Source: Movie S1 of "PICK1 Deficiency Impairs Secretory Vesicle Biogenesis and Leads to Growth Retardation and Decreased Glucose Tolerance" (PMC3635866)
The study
The authors examine PICK1, a protein with a lipid-binding BAR domain, in flies, mice and cultured endocrine cells, and test whether it has a role in the secretory pathway and in hormone storage.

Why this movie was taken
It is live confocal imaging of a GH1 cell (growth-hormone-secreting pituitary line) transiently co-expressing two tagged proteins. Yellow: YFP-PICK1 BAR, a truncated PICK1 lacking the N-terminal PDZ domain, used because that part is known to autoinhibit the BAR domain; the BAR sequence is not mutated. Cyan/blue: GalT-Cerulean, a Golgi marker. Single merged panel, no printed clock or scale bar. 100 frames, about 3 s apart, about 5 min in total; field about 24 × 24 µm (260 × 260 pixels), about 35 °C. The two channels were scanned alternately line by line, and the images were smoothed with a mean filter. It appears to be one optical plane, though this is not stated explicitly. A companion movie shows a mutant BAR domain.

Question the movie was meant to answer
Where is the YFP-PICK1 BAR signal relative to the Golgi marker, and how does it behave over time?

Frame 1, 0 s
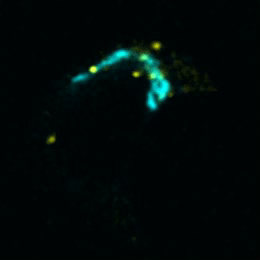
A growth-hormone-secreting GH1 cell sorts its cargo through the Golgi, whose trans side normally buds immature secretory granules that leave and mature in the cytoplasm. GalT-Cerulean, a resident Golgi enzyme tag, marks this organelle as a curved ribbon, thick and looped at one end and thin at the other, arching over an unlabelled region that is probably the nucleus. BAR domains pair into crescents that bind curved, negatively charged membrane. Without its inhibitory PDZ domain, the PICK1 BAR domain should be free to show which membranes it prefers.

At the start, YFP-PICK1 BAR is concentrated in a few discrete puncta rather than coating the ribbon evenly. One bright punctum sits in the thin arm, at least two overlap the thicker arm, two lie just off the ribbon, and one is several micrometres away. The separate puncta carry little visible GalT, as expected if they are post-Golgi carriers that exclude resident enzymes. Weak, grainy BAR signal also lies on the outer side of the Golgi.

This arrangement would fit carriers forming at the Golgi and leaving, but a still image fits equally well with vesicles arriving, endosomes passing by, or clusters produced by overexpression. The movie can test whether puncta emerge from the ribbon and move away.

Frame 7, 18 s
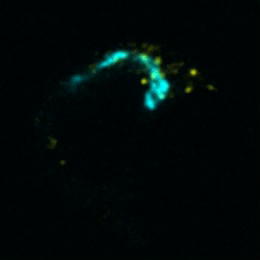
BAR-positive carriers around the Golgi are mobile and turn over within seconds, while GalT-Cerulean shows the ribbon itself barely rearranging. A punctum beyond the outer bend appears to drift about 1.5 µm toward the ribbon and touches it by 18 s, so movement is not only outward. On the outer side, the grainy BAR signal gives way to three distinct puncta. They brighten roughly where they lie, with no visible track from the ribbon, so they could be vesicles entering the focal plane, slowing enough to be resolved, or recruiting more BAR.

The bright punctum in the thin arm fades in place, and the distal one also dims. As GalT dims at the tip of the thin arm too, focus probably contributes there, alongside possible BAR release or carrier departure. Two BAR-rich sites on the thicker arm persist throughout, suggesting stable Golgi subdomains, perhaps sites of budding or docking. No budding is seen yet.

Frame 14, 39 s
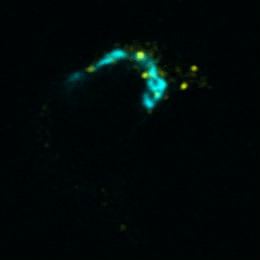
The Golgi is redistributing BAR among fixed sites rather than simply gaining it: total BAR on the ribbon fluctuates without a clear rise. At the crown of the arch, a weak BAR signal brightens in place over about 20 s into the strongest punctum on the ribbon, while nearby GalT stays steady. This could be progressive BAR assembly on a budding domain, or a vesicle docking: the punctum touching the ribbon at 18 s vanishes as this site first brightens, but no path links them. The thin-arm site that had faded by 18 s brightens again within about 6 s at a GalT-poor gap, then dims but stays, so BAR loading there may be reversible.

The carrier on the concave side holds its distance until about 36 s, then steps roughly 0.5 µm to the ribbon, another inward movement. Two outer carriers stay in the same neighbourhood, as if tethered, and flicker independently, which suggests individual movement through the optical plane rather than a whole-cell focus change. The third outer punctum is lost. No BAR-positive carrier is seen detaching yet.

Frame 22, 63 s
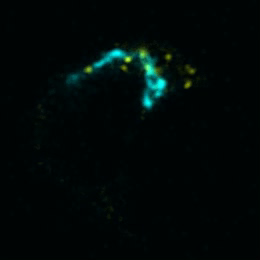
BAR-positive material is now turning over at the Golgi. The crown punctum starts losing signal just after 39 s. By 48 s a separate carrier appears about 1.5 µm outside it, lingers, then steps roughly 0.8 µm farther out by 63 s. This is the first clear outward movement near the ribbon and would suit a budded granule released from a tether. No visible path links it to the crown, however, so BAR dissociation at the crown plus a carrier entering focus remains possible.

On the concave side, a punctum appears at 48 s and seems to move about 0.8 µm to the GalT-poor stretch beside the crown, where it brightens and stays, as if docked. A second, weaker one then appears beneath it. Traffic therefore probably runs both ways.

The thin-arm site brightens until 60 s and dims again, supporting reversible loading. On the thick arm, BAR persists at the edge where the concave carrier arrived at 39 s, as if it stayed docked, and lies about 0.6 µm nearer the crown by 63 s. A weaker BAR site lower down, beside the loop, has nearly faded although GalT there persists. BAR occupancy therefore lasts for different times at neighbouring sites on the same membrane.

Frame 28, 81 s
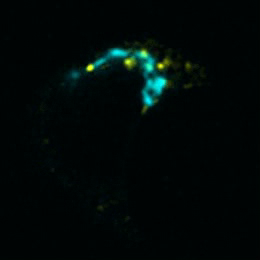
BAR-positive carriers now appear to separate from the Golgi edge and also to meet one another. After a carrier appears about 1 µm outside the thick arm at 75 s, two are visible at 78 s, the brighter one touching the ribbon. By 81 s it sits roughly 0.5 µm away, across a gap with little GalT. This is the best detachment candidate so far, but the bright punctum appeared within one frame, so a carrier that moved in, touched briefly and retreated is equally possible.

On the concave side, the weaker carrier first drops away, then joins the docked one by 81 s as a lobed body. They may be clustering or fusing, as immature granules can elsewhere, or merely overlapping.

The thin-arm site fades, then brightens abruptly at 81 s about 0.4 µm along, more like a carrier arriving or entering focus than the reversible loading I proposed. BAR also persists at the thick arm's lower tip from 66 s, ending as a short GalT-poor extension. The two carriers farther out beyond the thick arm fade together between 75 and 78 s, just as the two nearer ones appear. They may have dropped out of focus, or one may have moved inward to become a carrier now beside the ribbon.

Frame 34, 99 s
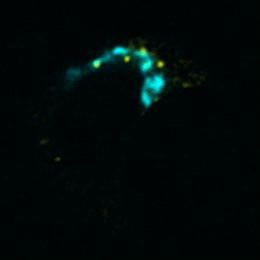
BAR-positive carriers now mostly stay close to the Golgi rather than dispersing. The thin-arm punctum moves about 0.6 µm along the arm toward the crown within 6 s, then stops. It keeps most of its BAR while moving but gains GalT overlap, so it shifts onto enzyme-rich membrane; only after stopping does its BAR signal fall, unevenly, to about half by 99 s. This could be a carrier docking and then shedding BAR or sinking out of focus, or a BAR domain sliding along a tubule; either supports a mobile structure over the fixed, reversibly loaded site I first proposed.

The candidate for detachment makes no further progress: a carrier stays about 0.5 µm outside the thick arm, dimming by 84 s and sharpening again by 99 s. It may be tethered, although the neighbouring carrier's loss leaves its identity uncertain.

The lobed concave body resolves into one smaller, dimmer punctum beside the ribbon. Its total BAR falls by more than half rather than staying at the combined level, which gives no support to fusion; separation or loss from focus is likelier. BAR at the thick arm's tip shortens and nearly disappears, while a weak punctum persists beside it.

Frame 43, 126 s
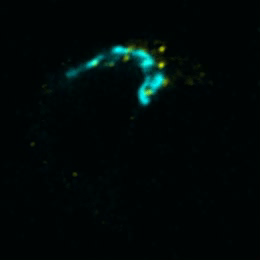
The Golgi loses a long-lived BAR site while new BAR-positive structures appear, and a carrier outside it may be dividing. The crown punctum, which has carried BAR since the start, brightens about twofold from 99 to 108 s and shifts about 0.2 µm outward, so it caps the GalT membrane, then has mostly gone by 114 s. A granule that buds and leaves would look like this, but BAR dissociation would too, as no departing carrier can be traced.

The carrier parked outside the thick arm elongates into two lobes at 117 s and looks single and round at 120 s. By 126 s a second carrier lies about 1.5 µm from it; either the parked carrier split, or another one passed by.

BAR largely leaves the thin arm while GalT there sharpens, so defocus of the arm does not explain this loss. A faint BAR structure settles against the thick arm's outer edge, and another appears in its GalT-poor loop at 126 s, origin unseen. The concave-side carrier stays put but dims, probably docked, while a distal one apparently moves about 2 µm farther along the presumed nuclear edge, despite dropping from view at 114 s.

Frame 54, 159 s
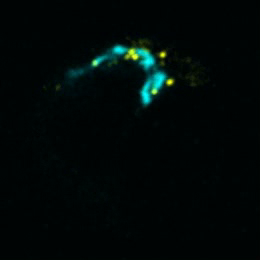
BAR is condensing into compact puncta at several Golgi sites, and one of these is now the best budding candidate so far. Against the thick arm's outer edge, a diffuse BAR patch persists until 144 s, sharpens by 147 s and peaks around 153 s. By 159 s it sits about 0.3 µm farther out with little GalT, as expected for a carrier that excludes resident enzymes. No neck or scission is resolved, so a docked vesicle entering focus could look similar.

At the crown, BAR now occupies a new, GalT-poor site about 0.8 µm toward the thin arm from the punctum lost at 114 s. It is weak at first, brightens severalfold between 129 and 132 s and stays bright, more like a carrier arriving or entering focus than slow assembly. A second punctum joins its concave side by 159 s, perhaps from a weak BAR patch on the concave face of the bend. BAR in the thick arm's loop also tightens, and the thin-arm site refills near where it was, reviving reversible loading there. Distal carriers vanish after 144 s, suggesting some focus drift, but the staggered brightening argues against drift alone.

The outer carrier repeatedly elongates. From 150 s its bright part lies about 0.6 µm farther out, leaving a weak remnant behind through 159 s. An unequal split therefore remains possible, as does one carrier moving past a dim neighbour.

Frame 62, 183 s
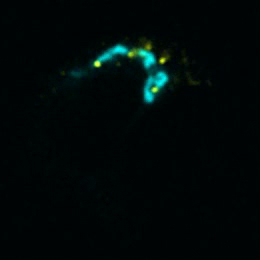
Carriers are leaving or shedding BAR at some Golgi sites while others keep theirs, so the condensation I described at 159 s was temporary and local. The budding candidate beside the thick arm stays bright and free of GalT at 162 s, then is gone by 168 s, leaving only a faint BAR smear at the ribbon edge. A granule may have departed, but with no path visible, loss from focus or BAR dispersal fits equally well.

The crown cluster shrinks from several puncta to one weak, variable patch from 168 s. Meanwhile the loop punctum persists and the thin-arm punctum brightens almost in place, now sitting where strong GalT ends. These opposite changes, with GalT still sharp, argue against focus drift alone and fit stable BAR-rich subdomains or docked carriers.

Outside the bend, the carrier blurs into an elongated patch, then a compact punctum reappears by 183 s about 0.5 µm nearer the thick arm. It could be the same carrier turning back or a different one.

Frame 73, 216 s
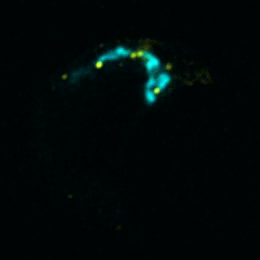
The longest-lived BAR-positive structures appear physically held by the Golgi. As the thick arm shifts about 0.2 µm, the punctum in its loop moves with it, and the thin-arm punctum stays at the end of strong GalT. This favours BAR-rich subdomains or firmly docked carriers over vesicles passing by.

The crown rearranges its BAR rather than reloading. The amount in its GalT-poor gap varies little, but the patch spreads along the gap by 189 s, stays elongated through 198 s, dims slightly, then resolves into two puncta about 0.6 µm apart at 216 s. A BAR-coated tubule segment breaking into buds could produce this, but so could two neighbouring carriers moving through focus; neither leaves.

The carrier outside the bend slides about 0.5 µm along the ribbon's edge to the junction with the thick arm by 195 s and nearly fades. A punctum reappears farther out at 207 s and by 210 s lies about 0.6 µm away relative to the ribbon. If it is the same carrier, it visited without fusing. Beyond the faint thin-arm tip, a punctum brightens and persists, probably a carrier held there.

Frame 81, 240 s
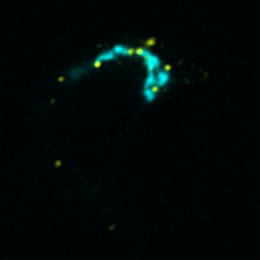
BAR-positive carriers are gathering and parking around a Golgi that keeps its own BAR sites. Just outside the outer bend, a diffuse, grainy BAR patch tightens from about 231 s into one bright, GalT-free body. No track leads from the ribbon, so moving vesicles may be slowing and clustering there, or a carrier may be settling into focus.

The carrier beside the thick arm moves in about 0.3 µm by 225 s, then brightens and stays at the ribbon edge, which favours docking. The two crown puncta draw together, blur into one elongated body and end about 0.8 µm apart. This reversible spacing weakens the bud-breakup idea from 216 s and suits two neighbouring carriers or domains. The thin-arm punctum holds, and the loop punctum remains but dims.

More distal carriers appear along the presumed nuclear edge. They barely move between frames, so they are probably held there, with their arrival unseen. A very faint GalT thread leaves the thick arm's tip without BAR, perhaps a Golgi tubule.

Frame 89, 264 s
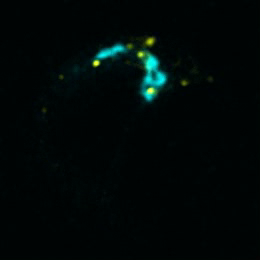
The Golgi ribbon appears to be opening at its crown, with BAR-positive sites staying at both edges. The two crown puncta converge into one elongated body at 252 s, then separate to about 1.2 µm as the GalT-poor gap between the arms widens from roughly 1.5 to 2.2 µm. Each ends near the tip of a different arm, suggesting attachment to separate membranes. The ribbon might be thinning or parting there, though a connection tilting out of focus would look the same.

The carrier I thought docked beside the thick arm is gone by 261 s, so any tether was temporary. A punctum sharpens about 2 µm farther out by 264 s, but grainy BAR was already there before the carrier vanished, so it need not be the same one.

The loop punctum dims and shifts about 0.4 µm onto the GalT membrane, then brightens about threefold within 3 s, probably through carrier arrival or refocusing. The thin-arm site holds.

Distal carriers, nearly still up to 240 s, now move: one shifts about 1 µm and parks, while another drifts similarly before vanishing.

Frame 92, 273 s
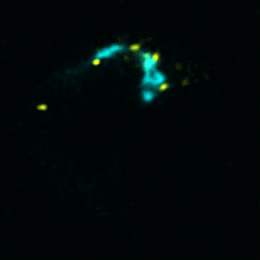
BAR-positive carriers are now moving in both directions across the Golgi edge, along tracks that can be followed. The bright body parked outside the outer bend compacts by 267 s, then travels about 1.5 µm inward and slows as it meets the top of the thick arm, as if captured. This supports a carrier or cluster that can return to the ribbon, although contact does not show fusion.

The loop punctum does the opposite: it creeps outward until 270 s, then steps about 0.9 µm to the arm's outer edge, leaving a GalT-poor gap. This is the clearest release candidate so far, because the path is nearly continuous. It still touches the ribbon, and no scission is resolved, so a docked carrier coming loose fits as well as budding.

At the crown, the thick-arm punctum fades and two puncta near the thin-arm tip become one elongated body, weakening my idea that each was attached to a separate arm. The thin-arm site holds. A bright distal carrier appears by 273 s, origin unclear.

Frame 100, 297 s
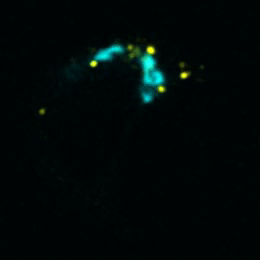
BAR-positive carriers end the movie held at or near the Golgi edge. The carrier that met the top of the thick arm moves back about 0.7 µm within 3 s, dims until 285 s, then sharpens about 0.8 µm from its contact point, just beyond the GalT membrane. The contact I described as capture was therefore brief, with no sign of fusion. The loop-derived punctum rounds up but stays against the arm, so it has not been released and may be tethered.

At the crown, the elongated BAR body resolves into two puncta by 279 s. The one at the thin-arm tip keeps a modest, steady signal to the end, while its brighter neighbour breaks up into a diffuse patch at 294 s, with GalT still sharp. BAR dissociation or local movement out of focus could explain this selective loss. Farther out, a carrier moves about 1 µm while brightening from 276 to 282 s, then stays nearly still, with a weaker neighbour beside it. The thin-arm site holds.

Overall, BAR favours small, GalT-poor structures beside the Golgi, some stable and others mobile. This fits immature secretory granules or their budding sites, but no scission was resolved, and without a cargo or endosome label other carriers remain possible.

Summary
In GH1 cells the Golgi sorts hormone into immature granules that bud from its trans side, and BAR domains can bind such small, curved membranes. Here GalT-Cerulean kept an arched ribbon throughout, while YFP-PICK1 BAR occupied discrete puncta on and beside it from 0 s. Two neighbouring crown sites took turns. One, on GalT-positive membrane, peaked at 39 and 108 s and then emptied. The other, in a GalT-poor gap about 0.8 µm away, filled abruptly at 132 s, peaked near 159 s and kept BAR in changing shapes for most of the remaining time, with one steady punctum and a diffuse patch at 297 s. Other sites lasted longer: one in the thin arm was intermittent at first and steady from about 147 s, and one in the thick arm's loop shifted with the membrane.

Carriers moved both ways. One travelled about 1.5 µm inward to the thick arm at 264–273 s, then moved off within 3 s. The loop punctum stepped to the arm's outer edge by 273 s but remained beside it at 297 s. Candidate departures (81, 108–114, 159–168, 273 s) never showed scission. Brief docking, tethering and BAR exchange therefore explain the movie as well as budding, and apparently single-plane imaging makes some disappearances ambiguous.

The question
The movie answers location clearly at this resolution: BAR does not coat the Golgi evenly but concentrates in puncta. Roughly two thirds of those detected lie on or within 0.5 µm of GalT-positive membrane, often at its edges and in GalT-poor gaps, and about a tenth lie more than 2 µm away. About 40–55% overlap GalT in the first three quarters and 30% in the last, although overlap at this resolution does not prove shared membrane.

It answers behaviour partly. Puncta persist, appear, fade and move over seconds, including toward the ribbon (264–273 s). Budding from the Golgi is suggested at 153–159 s and 270–273 s but not shown, since no neck, scission or fully traced departure is seen. The companion cell, with BAR carrying V121E-L125E in its amphipathic helix (a variant called fission-incompetent in later work [PMC8884907]), also has puncta along the Golgi. More of them lie far from it (about 26% against 10% beyond 2 µm), and the pattern changes more slowly (pixel correlation over 15 s 0.80 against 0.62). Puncta near the Golgi therefore do not need an intact helix, whereas their turnover and restriction to the Golgi might. This compares one cell with one cell at different brightness. Without a cargo label, immature granules remain an inference, though in insulin-secreting cells PICK1 is found on immature granules near the trans-Golgi network and not with an early endosome marker [PMC3635858].

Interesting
1. BAR occupies the GalT-poor gap at the crown for most of the time from 132 s, and the gap widens from about 1.2 µm at 180 s to 2.3 µm by 297 s. The gap may hold trans-Golgi or linking membrane without GalT. I am confident of the occupancy and widening but unsure whether the ribbon parts. Volumetric imaging with a trans-Golgi network marker, plus GalT photobleaching on one side, would test continuity.

2. A BAR-positive body touches the thick arm at about 270–273 s and then moves off. This could be transient tethering or membrane retrieval. The movement is fairly certain, the purpose is not. Photoactivated BAR, labelled growth hormone, endosomal markers and microtubule disruption would separate granules from endosomes and show what drives the motion.

3. The thin-arm punctum sits where strong GalT ends (159, 240, 297 s), while the tip beyond is dim. It may mark a membrane boundary or a persistent budding site; defocus of the tip is an alternative. I am moderately sure of the position. Photobleaching the punctum would show whether BAR exchanges there, and correlative electron microscopy would show a bud, tubule or docked vesicle.

